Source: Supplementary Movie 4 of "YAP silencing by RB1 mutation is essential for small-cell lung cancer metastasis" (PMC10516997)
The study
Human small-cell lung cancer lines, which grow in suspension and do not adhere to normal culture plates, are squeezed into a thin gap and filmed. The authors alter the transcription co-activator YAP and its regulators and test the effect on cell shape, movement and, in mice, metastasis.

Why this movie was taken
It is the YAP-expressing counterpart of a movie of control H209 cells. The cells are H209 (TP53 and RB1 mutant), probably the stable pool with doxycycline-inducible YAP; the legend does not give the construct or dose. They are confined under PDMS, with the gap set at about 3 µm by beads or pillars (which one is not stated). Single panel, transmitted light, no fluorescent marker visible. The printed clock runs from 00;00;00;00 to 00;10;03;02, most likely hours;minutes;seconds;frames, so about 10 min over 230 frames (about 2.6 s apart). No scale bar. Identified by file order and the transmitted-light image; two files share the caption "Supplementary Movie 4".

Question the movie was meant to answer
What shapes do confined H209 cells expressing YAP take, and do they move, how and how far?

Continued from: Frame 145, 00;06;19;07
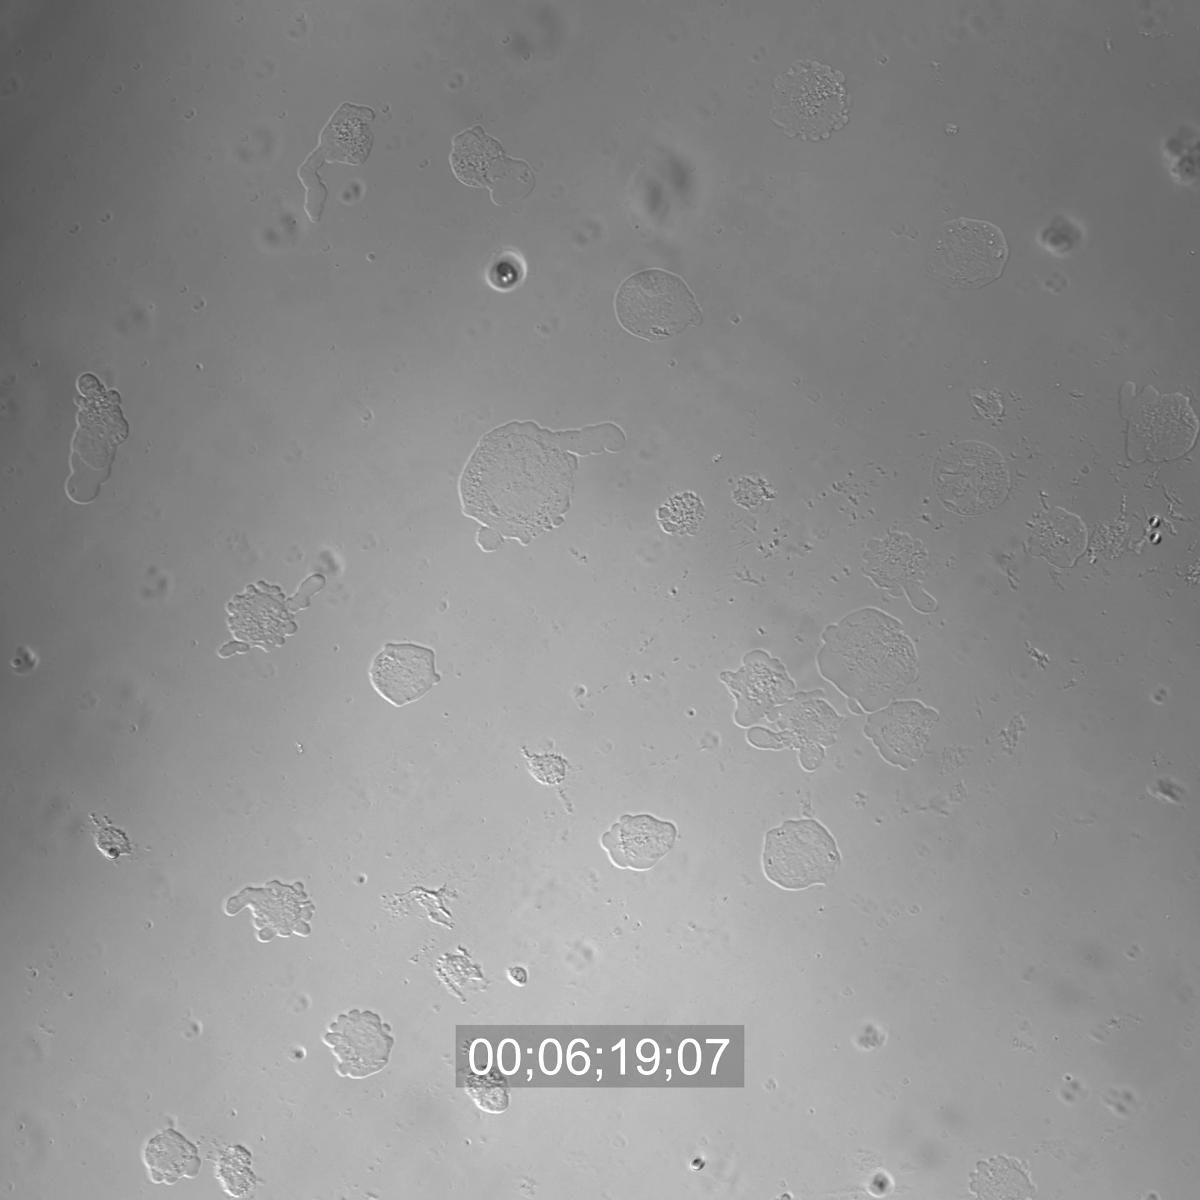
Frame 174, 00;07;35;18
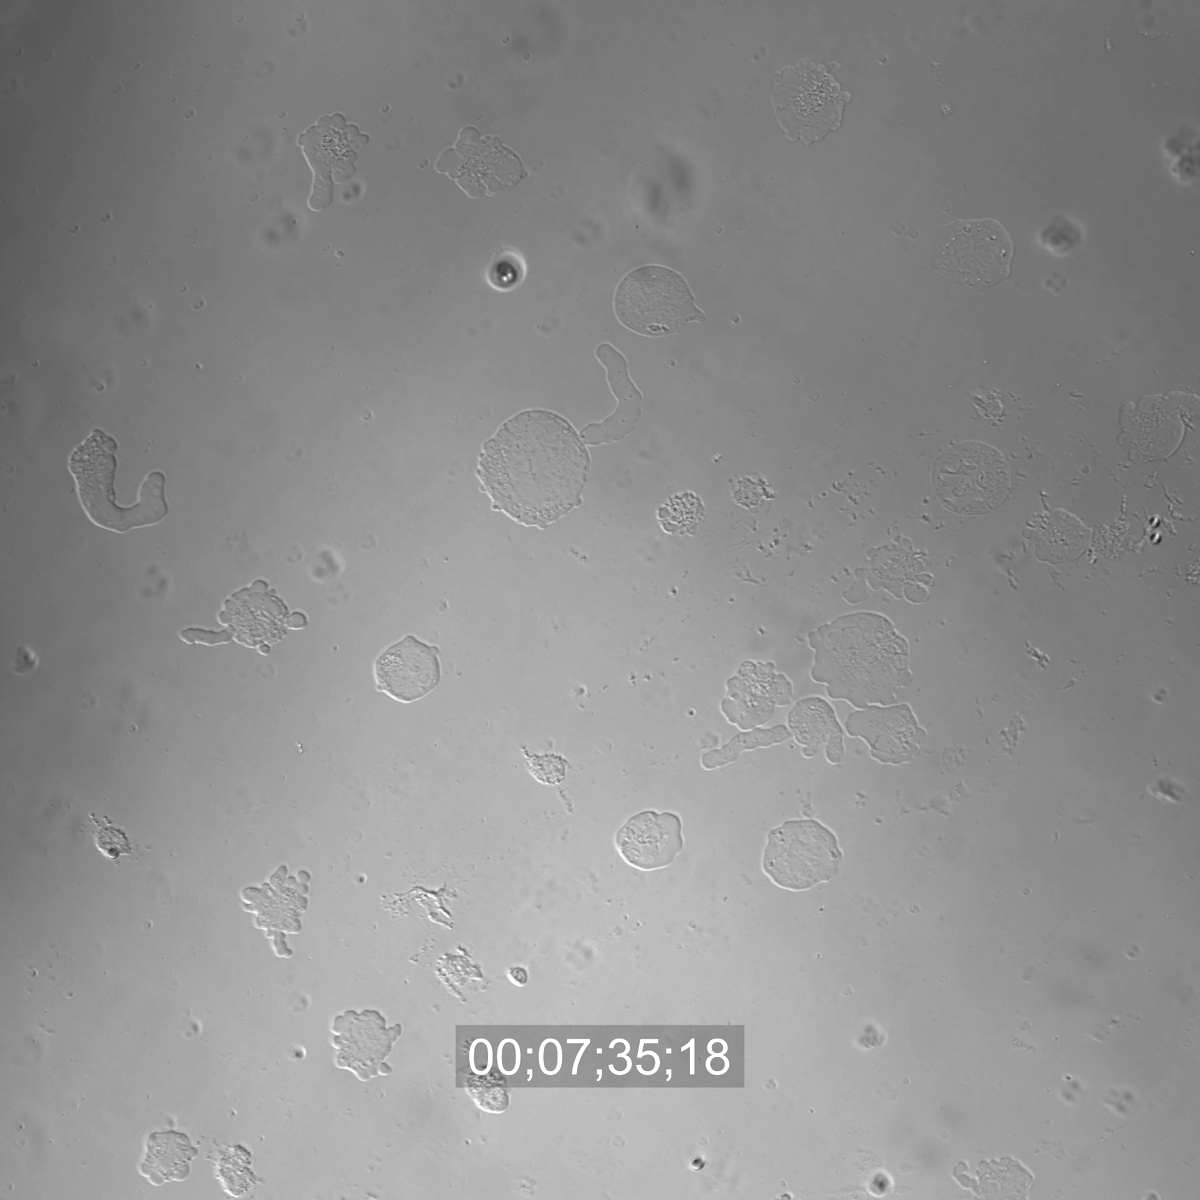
The far-left cell now moves by emptying itself into its own lobe, the clearest translocation so far. By 6:32 no narrow neck remains; only a thin transverse arc, probably old cortex, still separates granular from clear cytoplasm, and it fades after about 7:06. The cell becomes one continuous tube whose front keeps extending and bends sideways, then upward into a hook, while its granular rear, still carrying a few small blebs, withdraws by nearly a body width. Both ends move in a coordinated way, unlike in its earlier reversals, so my view that these only cancel no longer covers this cell. Sustained rearward cortical flow gripping the walls could drive this, but rear contraction pushing cytoplasm forward would look similar.

The giant cell lengthens and bends its new lobe, absorbs the old one and shifts slightly toward the outlet. Its narrow neck persists, perhaps limiting body entry.

Elsewhere reversals still dominate: the left-hand cell reduces its upper lobe to a bud while extending the opposite one, and the lower-left cell replaces its side lobe with successive outlets. Lobe formation alone therefore does not ensure travel.

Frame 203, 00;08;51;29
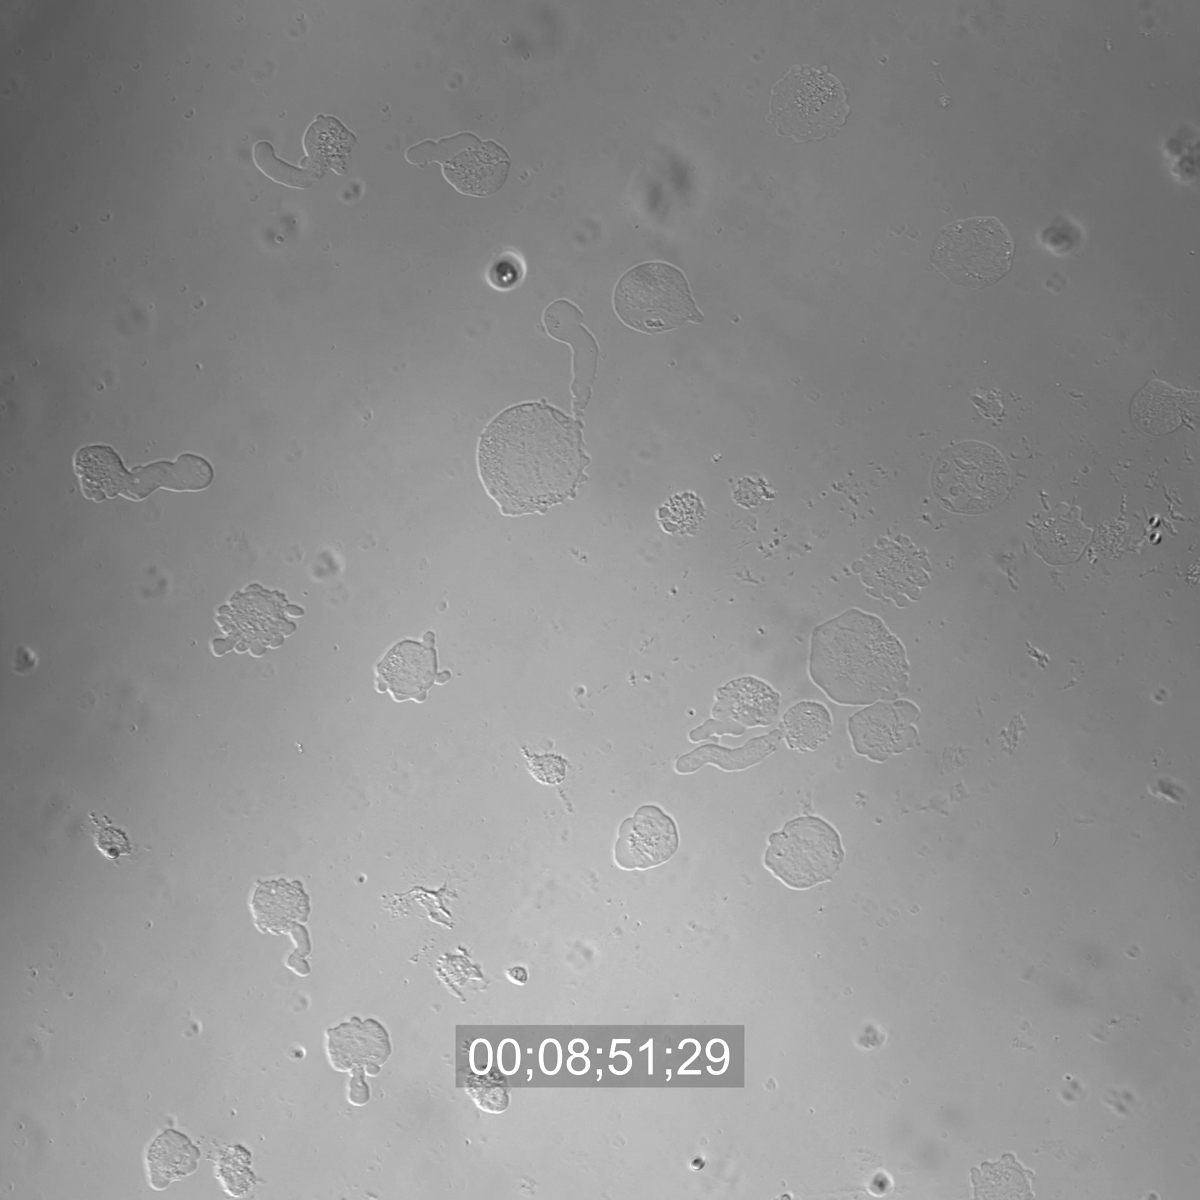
The far-left cell follows its lobe only slowly now. The front advances nearly another body width and straightens, but the granules gather into a rounded rear behind a renewed neck, and that rear gains less than half a body width. The burst of translocation has become mostly extension again, so any sustained cortical flow was short-lived, or the neck now holds the organelles, perhaps the nucleus, back. The giant cell straightens its lobe while its body barely follows, and its marginal blebs shift from the left to the right flank.

Elsewhere, single outlets again replace scattered blebs. The lower-left cell withdraws most of its projections by 8:01, then pushes out a long lobe within about 13 s that later only bends and shortens. The bleb-ringed cell fills one between about 7:46 and 8:01 and reels it toward a bud.

The left-hand smooth disc, which until now raised only a few low bumps at a time, grows a ring of projecting blebs from about 8:25, so a smooth outline does not mean an inactive cortex. The compact cell's clear bulge travels right, bottom, left, the same direction as before, although a second one opens at the top around 8:20; this strengthens the circus-movement reading.

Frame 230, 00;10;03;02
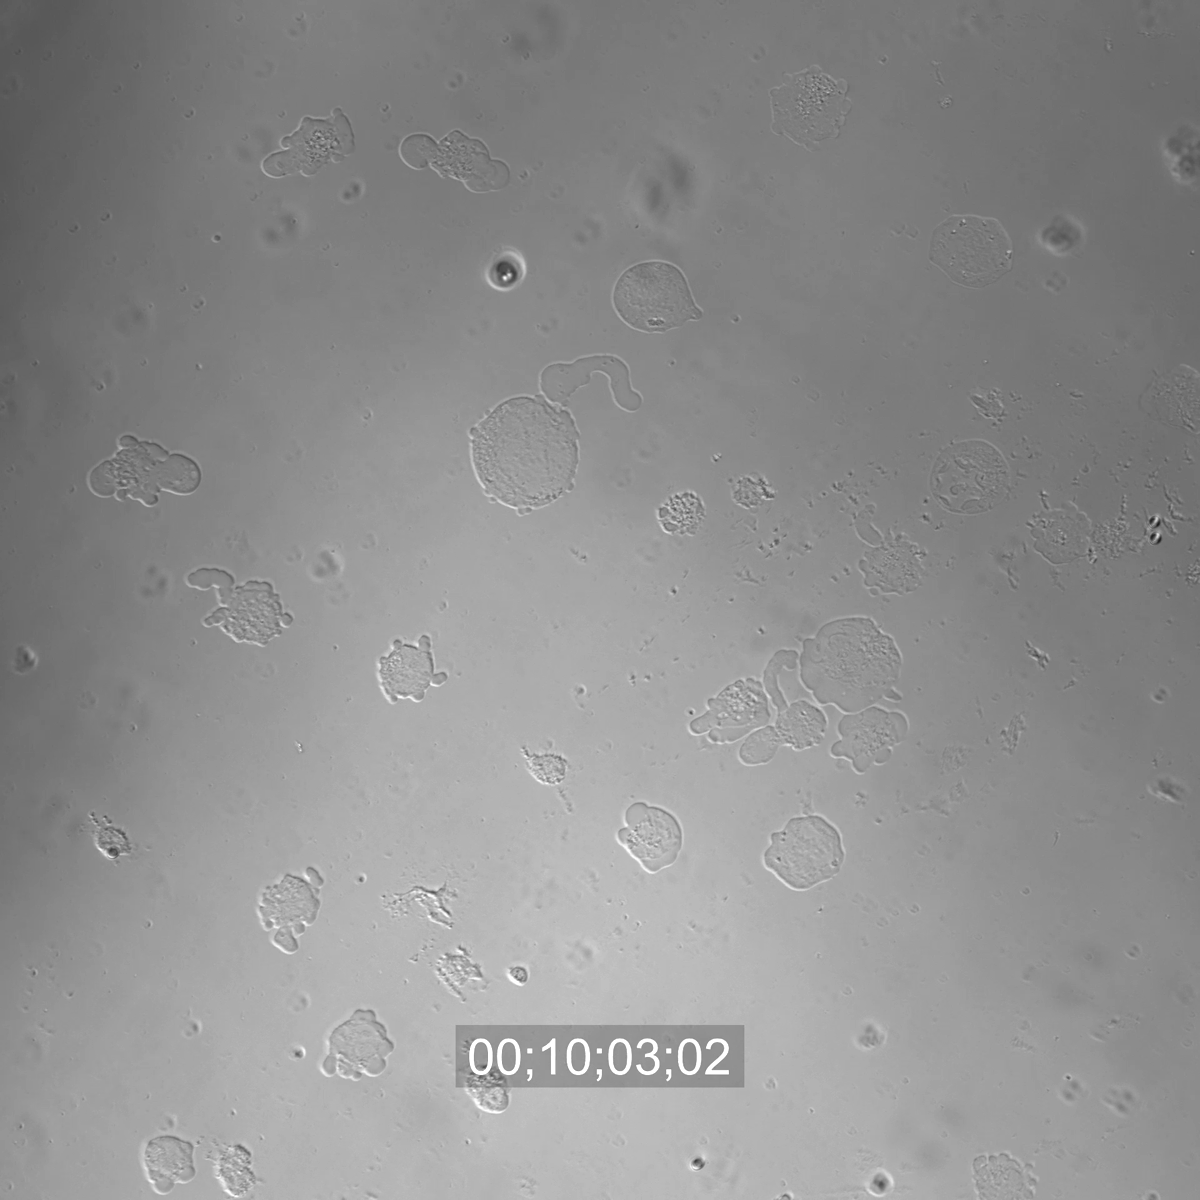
The far-left cell moves its granular contents partly into its old lobe, then opens a clear lobe at its former rear, so the neck was only a temporary barrier, not the lasting restraint I considered. The body gains less than its own width before polarity splits. The upper-left cell and its neighbour also end with granules between opposed clear lobes, an arrangement likely to cancel net force.

The giant cell's lobe folds over into a hook without clearly lengthening, and its body hardly moves. The bleb-ringed cell opens a second, side lobe by about 9:30, then draws both it and the older bud back to short blebs by the end; the left-hand cell does the opposite, filling a bent lobe mostly in the last 13 s. One cluster cell trades its long lobe for another between its neighbours. The compact cell's bulge again runs right to bottom.

Over ten minutes, these cells readily form large single lobes, but sustained travel is rare and short. Whether YAP causes this needs the control movie.

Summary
Confinement keeps these cells in cycles of pressure release and cortical repair. Contractile tension presumably drives cytoplasm through weak spots, then a rebuilt cortex resists and retracts it, although no cortical marker is visible. At 0:00 the cells already ranged from smooth discs to bleb-ringed cells and cells with one long lobe. By 2:03 several had concentrated growth in one outlet. Lobes often fill within one or two exposures (about 8 to 16 s) and withdraw more slowly. From 2:11 fresh blebs opened beside old lobes, and by 6:19 many cells, including the giant one, had reversed outlets. The far-left cell moved into its own lobe around 6:32–7:35, slowed, then split its polarity by 10:03. A disc that had raised only low bumps grew a ring of blebs from about 8:25.

Some cells also shift slowly. The outer-left cluster cell ends about one body width from its starting neighbours and about 1.4 widths from where it began. The far-left, upper-left and compact cells end about 0.7 to 0.8 widths from their starts. Inert remnants stay put.

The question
The movie answers it largely. Confined H209 cells take four main forms: smooth discs, bleb-ringed cells, cells with one long, often necked lobe, and cells with opposed lobes. Individual cells switch between them (0:00, 2:03, 6:19, 10:03). Most bodies move less than half their own width in ten minutes. A few move about one width, either in a lobe-led burst (far-left cell, 6:32–7:35) or by slow displacement (cluster cell, 0:00 to 10:03). Large lobes are therefore common and sustained lobe-led migration is rare. In the paper's control movie, over the same ten minutes, at least three isolated cells each end or pass about three to four body widths from their start behind a leading lobe, although other control cells stay ringed by blebs. The contrast fits the legend's claim that YAP represses amoeboid migration, with loss of persistence rather than of blebbing, but it rests on one field per condition. Absolute distance is unavailable without a scale bar, and new exposures come only about every 8 s, so faster steps are unresolved.

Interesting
First, the compact cell's clear bulge circulates in one direction, about once every 90 to 95 s. The rotation is clear until nearly 7:00 and less regular afterwards, when two bulges sometimes coexist. This suggests a circus movement, with membrane tearing ahead and cortex rebuilding behind. I am fairly confident of the rotation, less of the mechanism. Imaging labelled actin, membrane and ezrin, with and without ezrin inhibition, would test it.

Second, one lobe's growth often flattens the cell's other blebs, but not always (2:03 against 3:06). Outlets may share one pressure supply until a neck or stiff cortex isolates them. My confidence is moderate. Laser ablation of the cortex should collapse distant blebs if pressure is shared; tracking granules through necks would show whether flow is restricted.

Third, the outer-left cluster cell is displaced steadily, and its large and lower neighbours shift the same way, without a lasting leader lobe. Contact pushing, friction-driven crawling or local fluid flow could explain this. The displacement is clear, its cause uncertain. Tracer beads, isolated-cell comparisons and low-dose blebbistatin would separate these.

